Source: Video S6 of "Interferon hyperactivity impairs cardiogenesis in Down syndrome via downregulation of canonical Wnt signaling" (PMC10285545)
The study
The authors differentiate human induced pluripotent stem cells (iPSCs), from people with Down syndrome and congenital heart defects and from healthy donors, into cardiac cells. They test what interferon and Wnt signalling do in this process.

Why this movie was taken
It belongs to a pair comparing two doses of CHIR99021, a GSK-3 inhibitor that activates Wnt signalling, given only from day 0 to day 1 of monolayer differentiation. Here the trisomy 21 line D7 received 6 µM, the dose of the standard protocol, and was filmed on day 13 after induction. Single panel, greyscale transmitted-light view, no fluorescent marker. The corner brackets, cross and numbers 3.3, 4 and 5 look like a microscope reticle, not part of the culture. No clock or scale bar is shown; frame interval and playback speed are not stated.

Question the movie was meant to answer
Is there any spontaneous contraction in this culture, and if so where, how often and how strong?

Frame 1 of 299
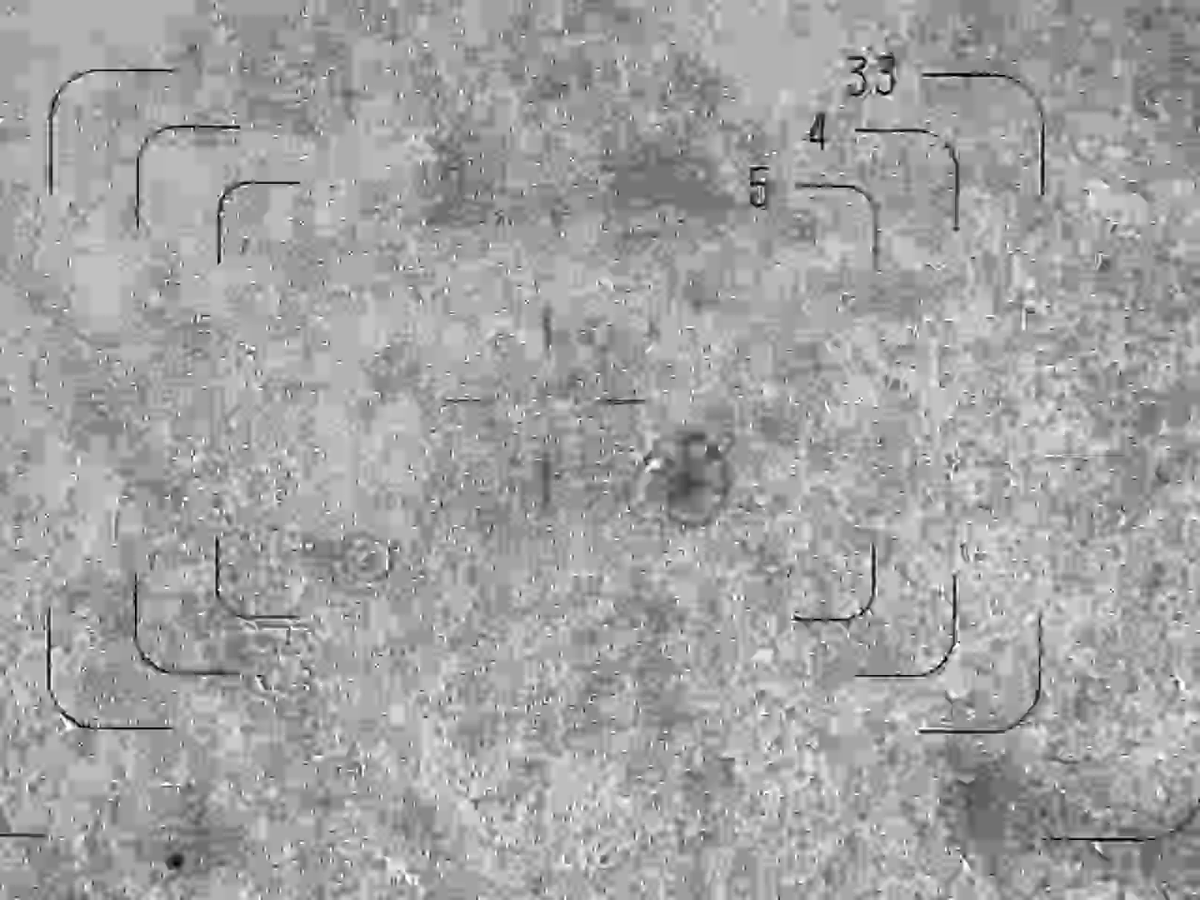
The culture is a sheet of cells derived from trisomy 21 iPSCs, thirteen days after a one-day pulse of 6 µM CHIR99021. By inhibiting GSK-3, the drug stabilises β-catenin and pushes pluripotent cells toward mesoderm. In standard protocols, Wnt must then fall for cardiac progenitors to form, and beating usually begins between about days 8 and 12. In a working cardiomyocyte, pacemaker-like depolarisation opens calcium channels, calcium released from the sarcoplasmic reticulum engages the sarcomeres, and gap junctions pass the impulse on so that neighbours shorten together. Chromosome 21 carries four interferon-receptor genes, and the study asks whether excess interferon signalling and altered Wnt disturb this route. The movie tests the functional endpoint: spontaneous contraction.

At this moment the cells appear to form a crowded, nearly continuous layer, with fine granular texture and no obvious bare areas. Diffuse darker patches are probably thicker or piled-up regions, and the rounded bodies near the middle may be cell clumps or dying cells lying on the sheet. Transmitted light cannot separate cardiomyocytes from stromal or other cells, and compression hides cell borders and any striations. One frame cannot show beating; that would appear as repeated, coordinated displacement and recoil of the sheet.

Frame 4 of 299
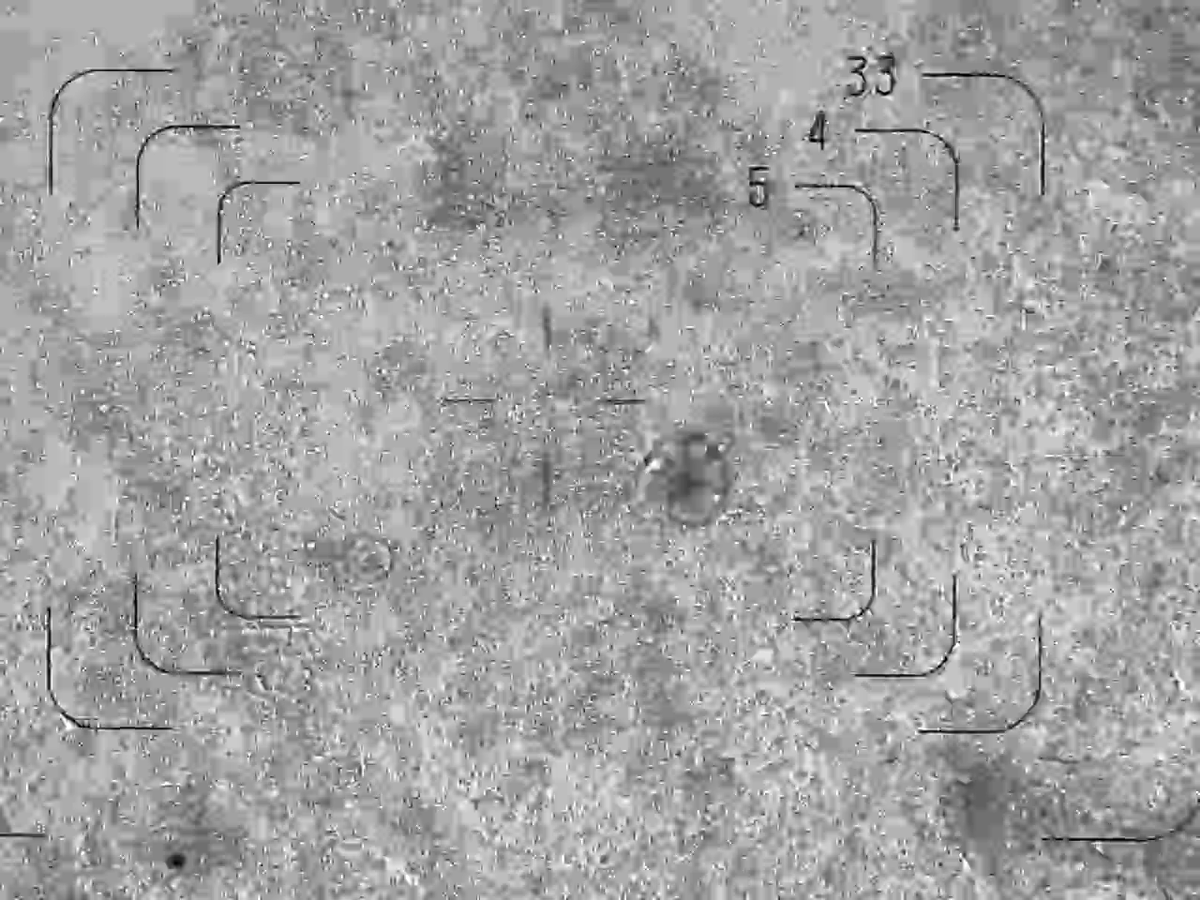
Part of the cell sheet probably begins to contract within these first four frames. After two still frames, the broad area on the smaller body's side starts to shift toward two thick patches near the edge of the view, while the farther of those patches shifts back toward it. The shift is small, less than a third of a small cell's width. The dark clustered cells on the other side of the large rounded body hold their positions, so this is neither the dish nor the camera moving.

Two areas drawn toward each other is what shortening cardiomyocytes between or within them would do: calcium from the sarcoplasmic reticulum engages the sarcomeres and attached neighbours are pulled in. The speckle sharpening across the whole layer is video encoding, which could blur positions but would not move one region and spare another. Cell outlines are still coarse, so I am only moderately sure until the cells are seen to recoil.

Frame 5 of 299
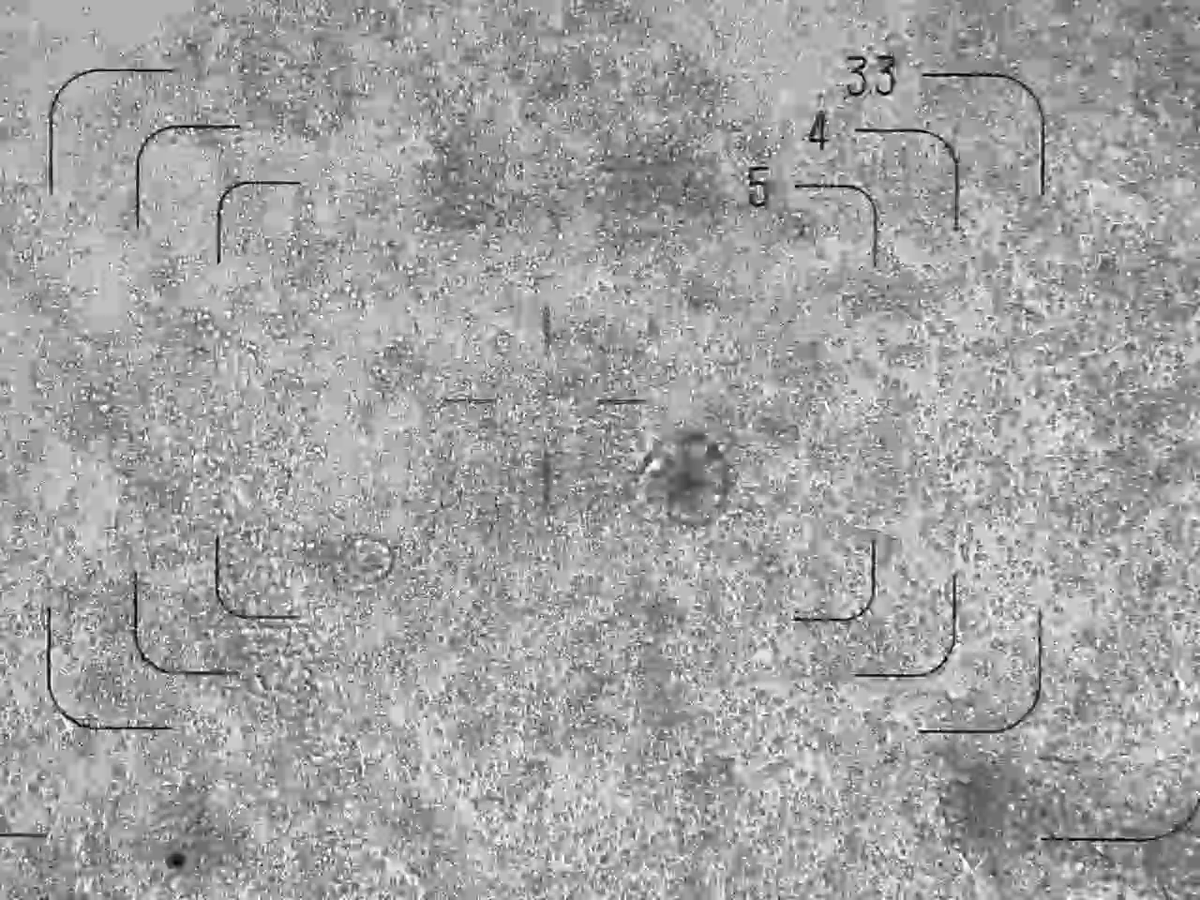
The contraction is near its peak at frame 5. The sheet on the smaller body's side is drawn further toward the thick patches and the farther thick patch further toward it, while the dark clustered cells beyond the large rounded body stay put. The active cells therefore occupy only part of this field, and the rest either lacks working cardiomyocytes or is not mechanically tied to those that contract.

The pull developed over about two to three frames, roughly a tenth of a second at ordinary video rate. That is far too fast for crawling cells or a slowly tightening sheet, and fits a calcium-triggered twitch. The denser grain across the layer is still encoding and hides how far individual cells move.

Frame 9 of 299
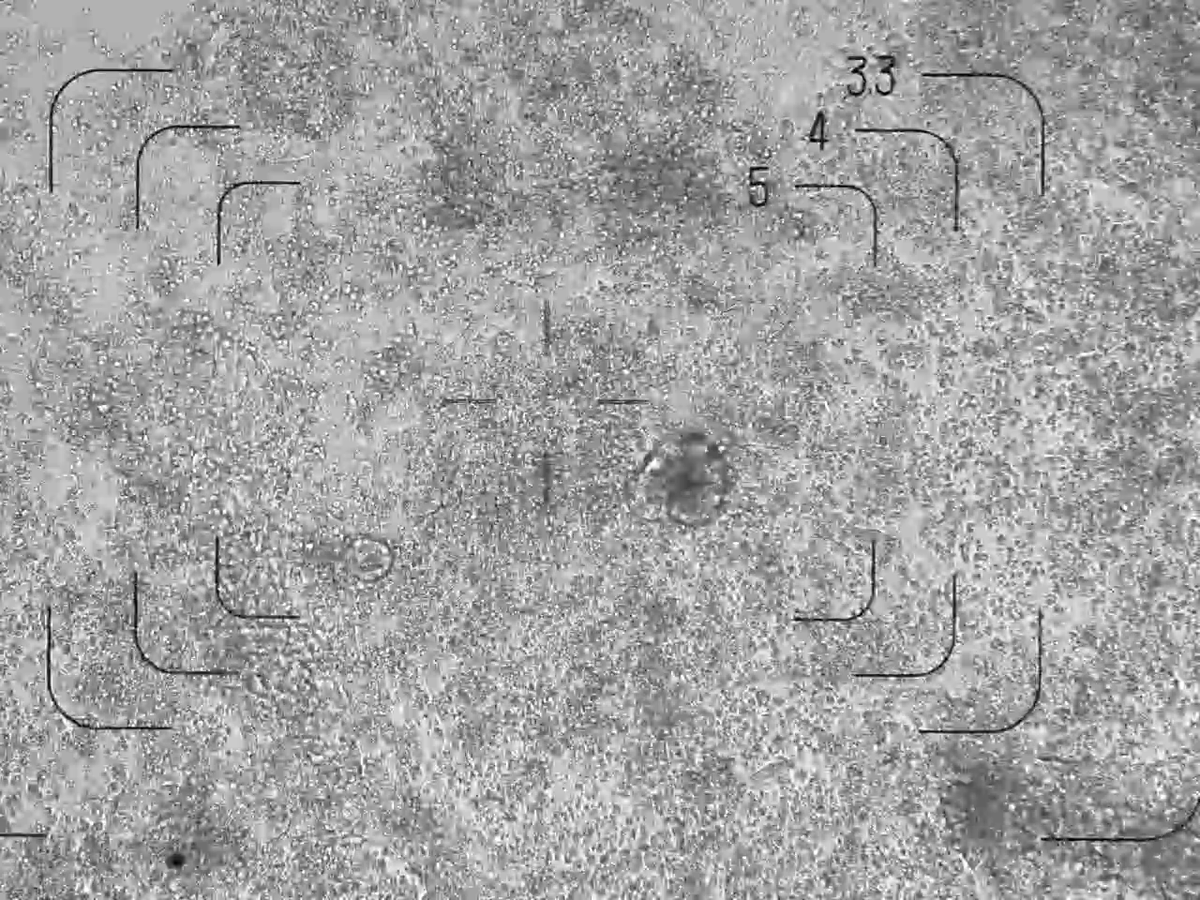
The contracted part of the sheet relaxes between frames 5 and 9, completing a beat. Cells on the smaller body's side and in the thick patches slide back the way they came; about half the shift is gone by frame 6 and most of it by frame 8. Pull followed by recoil is the signature of cardiomyocytes, as calcium is pumped back into the sarcoplasmic reticulum, the sarcomeres release and the stretched surroundings return them to length. This trisomic culture has therefore reached at least some contractile function.

The finer detail also suggests an uneven culture. Near the smaller body, a patch of rounded, cobblestone-like cells stands out from the finer-grained layer and lies within the recoiling side. The dark clustered cells beyond the large body show no comparable recoil. A smooth area at one corner of the view remains almost featureless, so the sheet may be thin there.

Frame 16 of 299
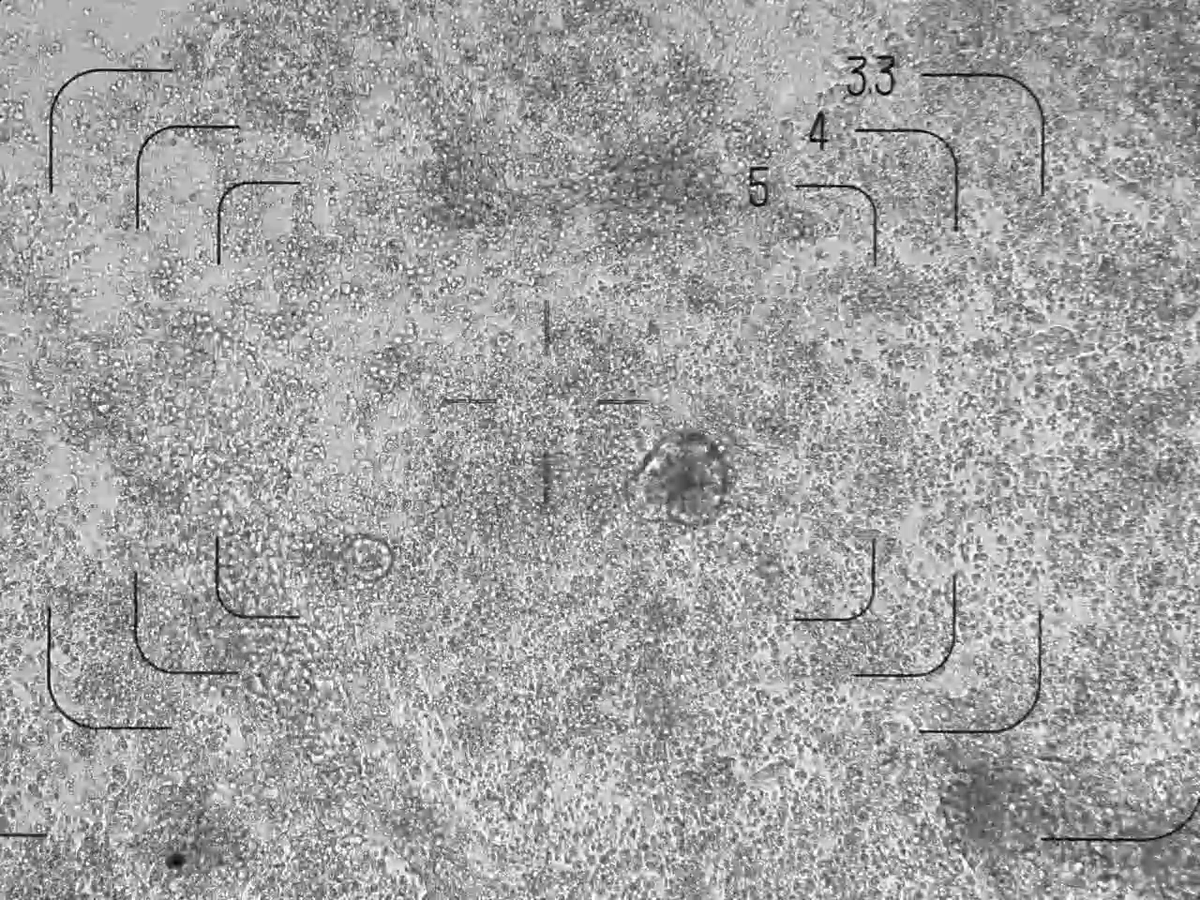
The cell sheet comes to rest between frames 9 and 16. Only the last small part of the recoil remains at frame 9, and by frame 16 the smaller body, the thick patches and the cells around them have settled into fixed positions. A fast release followed by a slow tail is common in immature cardiomyocytes, probably because residual calcium is cleared slowly and the surrounding layer eases back passively.

The sheet is now in diastole, when pacemaker-like currents would be bringing the membrane of the leading cells back to threshold. The cells between the large body and the nearest edge of the view gain sharper outlines in place, which is encoding. Faint grain also appears in the smooth corner area, so a thin or out-of-focus cell layer is at least as likely there as missing cells.

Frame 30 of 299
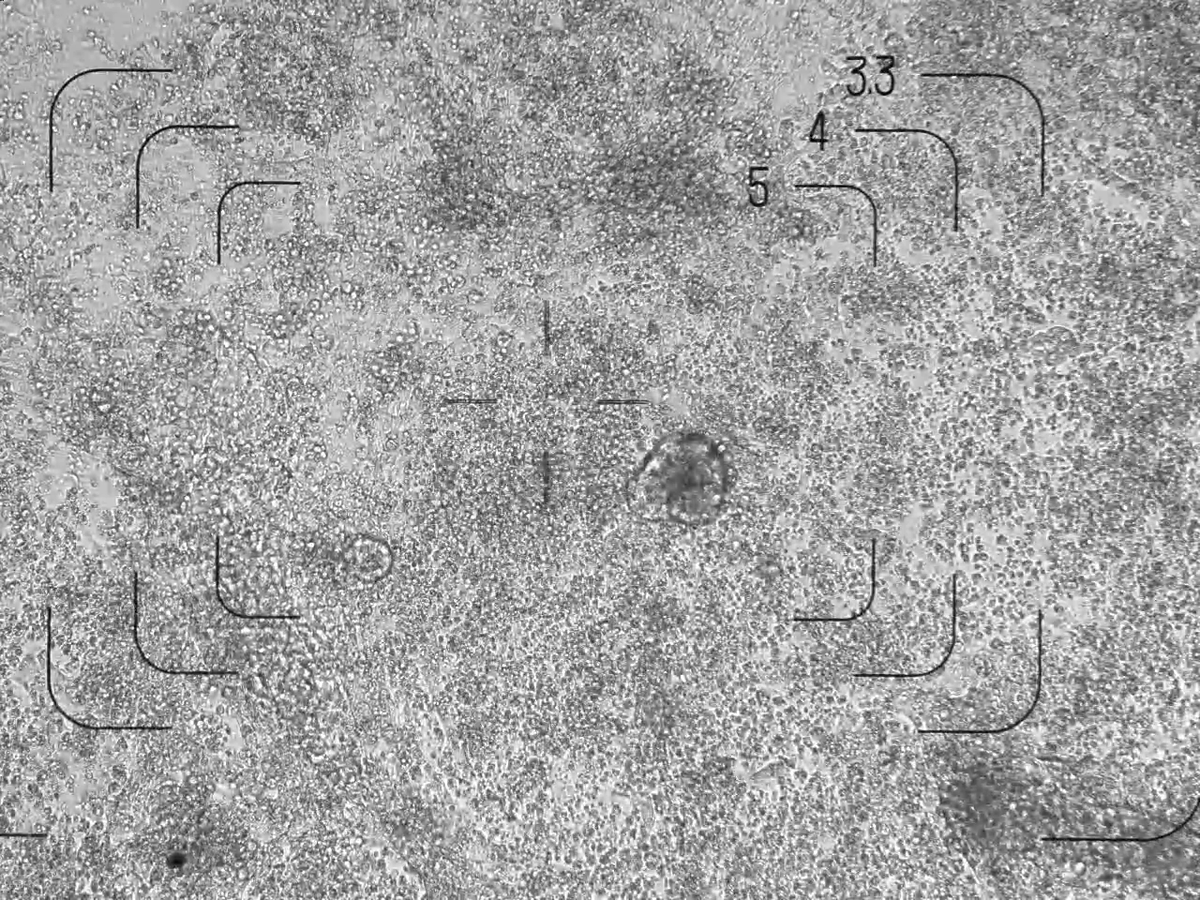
The culture starts a second beat at the end of this interval. The sheet stays at rest until frame 28, then from frame 29 the broad area on the smaller body's side is again drawn toward the two thick patches, and the farther patch toward it; by frame 30 it is past half of a full pull. The onset comes about 26 frames after the first, or 0.9 seconds at ordinary video rate, so the cells are firing spontaneously and repeatedly.

Beside the large body, the small dark cells and the pale gaps between them stay in register as the other side contracts. These cells look clustered and unevenly spread rather than joined in a uniform sheet. If the gaps are real breaks they could limit both gap-junction spread and mechanical pull, but cells there may equally be non-cardiac, loose or dying.

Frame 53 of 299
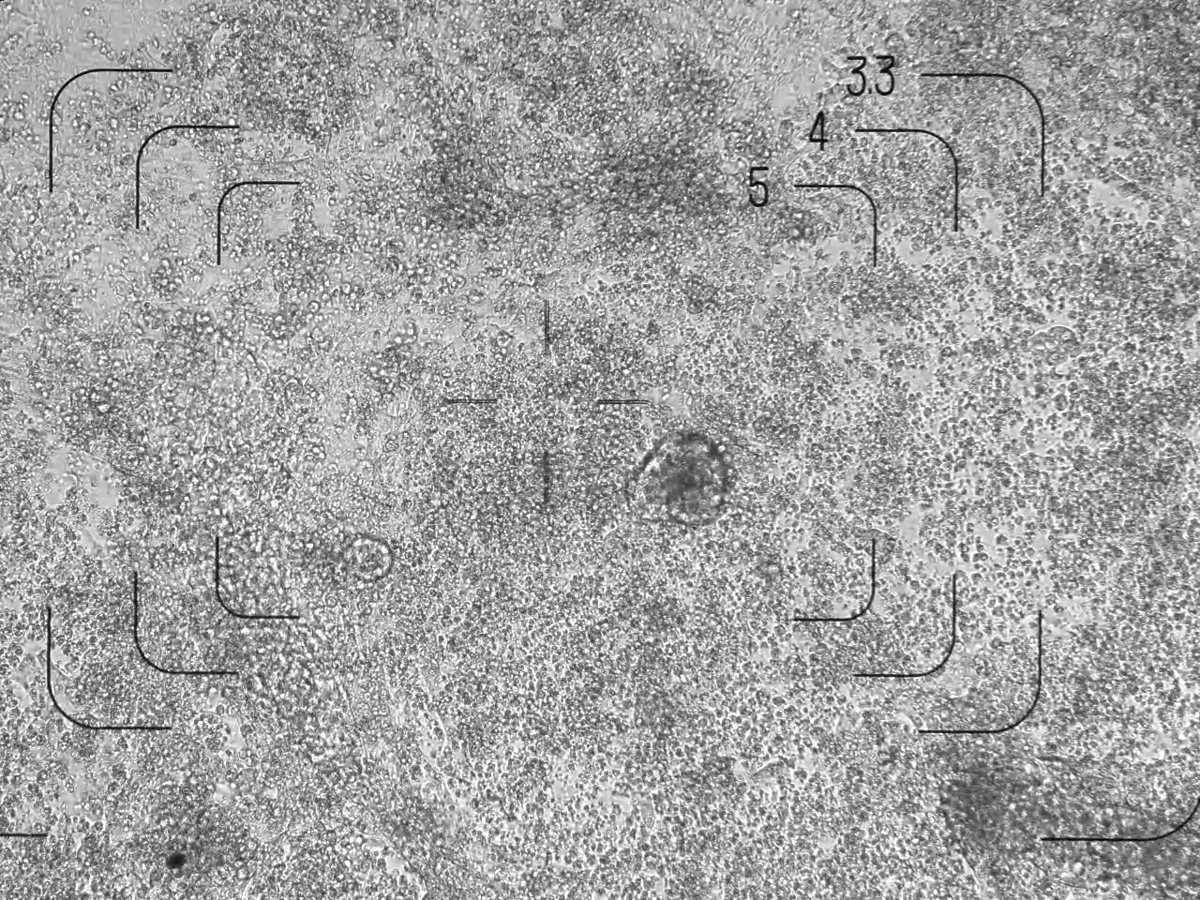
The second contraction peaks at about frame 32 and is mostly released by frames 35 to 36; the sheet then rests to frame 53. At the peak, the strongest movement is about a quarter to a third of a small cell's width, in the sheet between the smaller body and the thick patches and in the farther thick patch. The cobblestone-like patch and the smaller body are carried along by lesser amounts. The large rounded body also shifts slightly, although the layer beneath and beyond it hardly moves, so it may contain contractile cells of its own or be tugged through a connection from above.

At ordinary video rate, each twitch spends only about 0.13 seconds above half height. In single iPSC-derived cardiomyocytes contraction alone took about 0.16 to 0.45 seconds [PMC3984432], so this is a brief twitch, or the movie may play faster than real time. The dark clustered cells and their pale gaps stay still throughout.

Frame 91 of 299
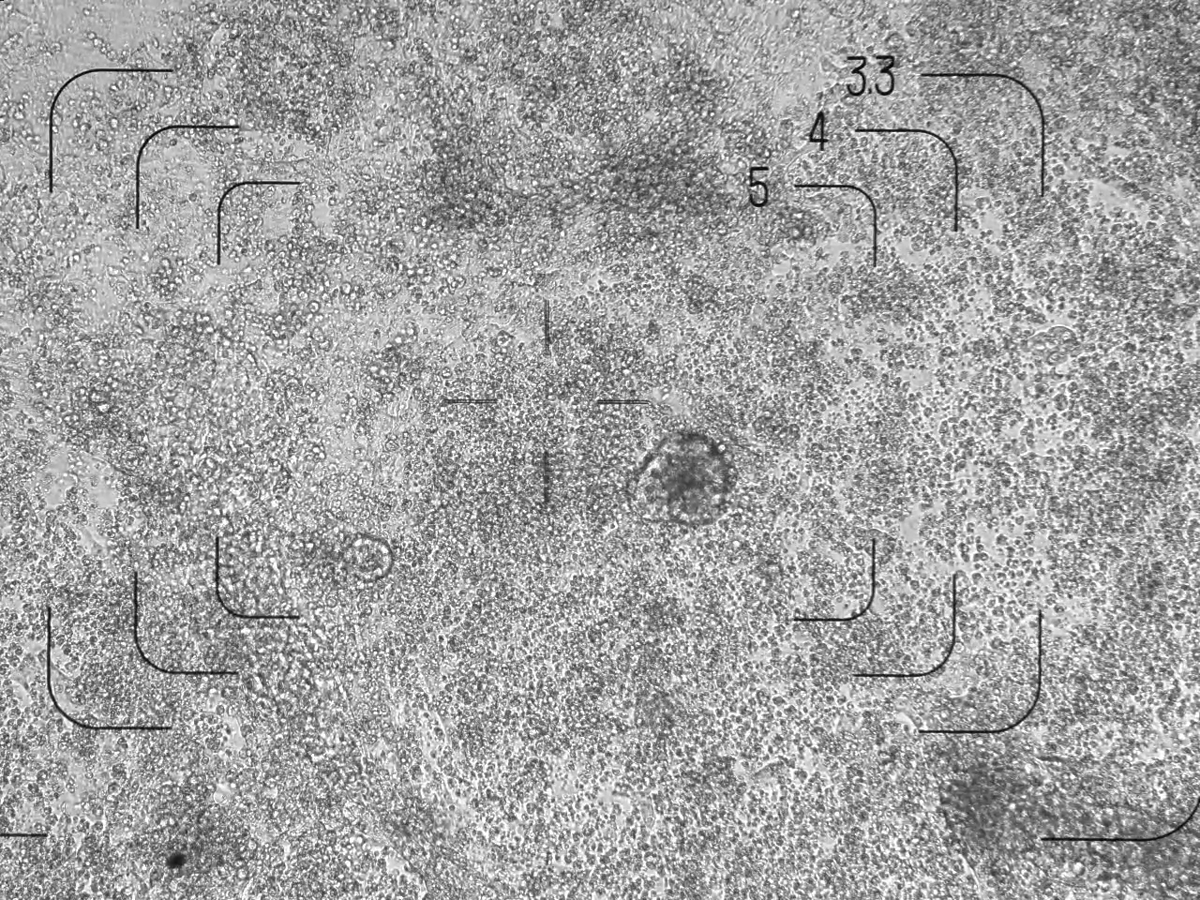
The culture beats a third time. The active side of the sheet starts to move at frame 59, is fully drawn in at frame 61, has mostly recoiled by frame 64 and then rests to frame 91. The peak comes 29 frames after the previous one, about one second at ordinary video rate, within the range of many iPSC-derived cardiomyocyte cultures.

The same cells move in the same directions by the same amount as before, and the dark clustered cells beside the large body again do not. A fixed pattern argues for stable groups of coupled cardiomyocytes rather than cells twitching independently. The still area could be non-cardiac derivatives or cardiomyocytes that lack sarcomeres, calcium cycling or coupling. Separating these would need a cardiac marker such as troponin T, or calcium imaging.

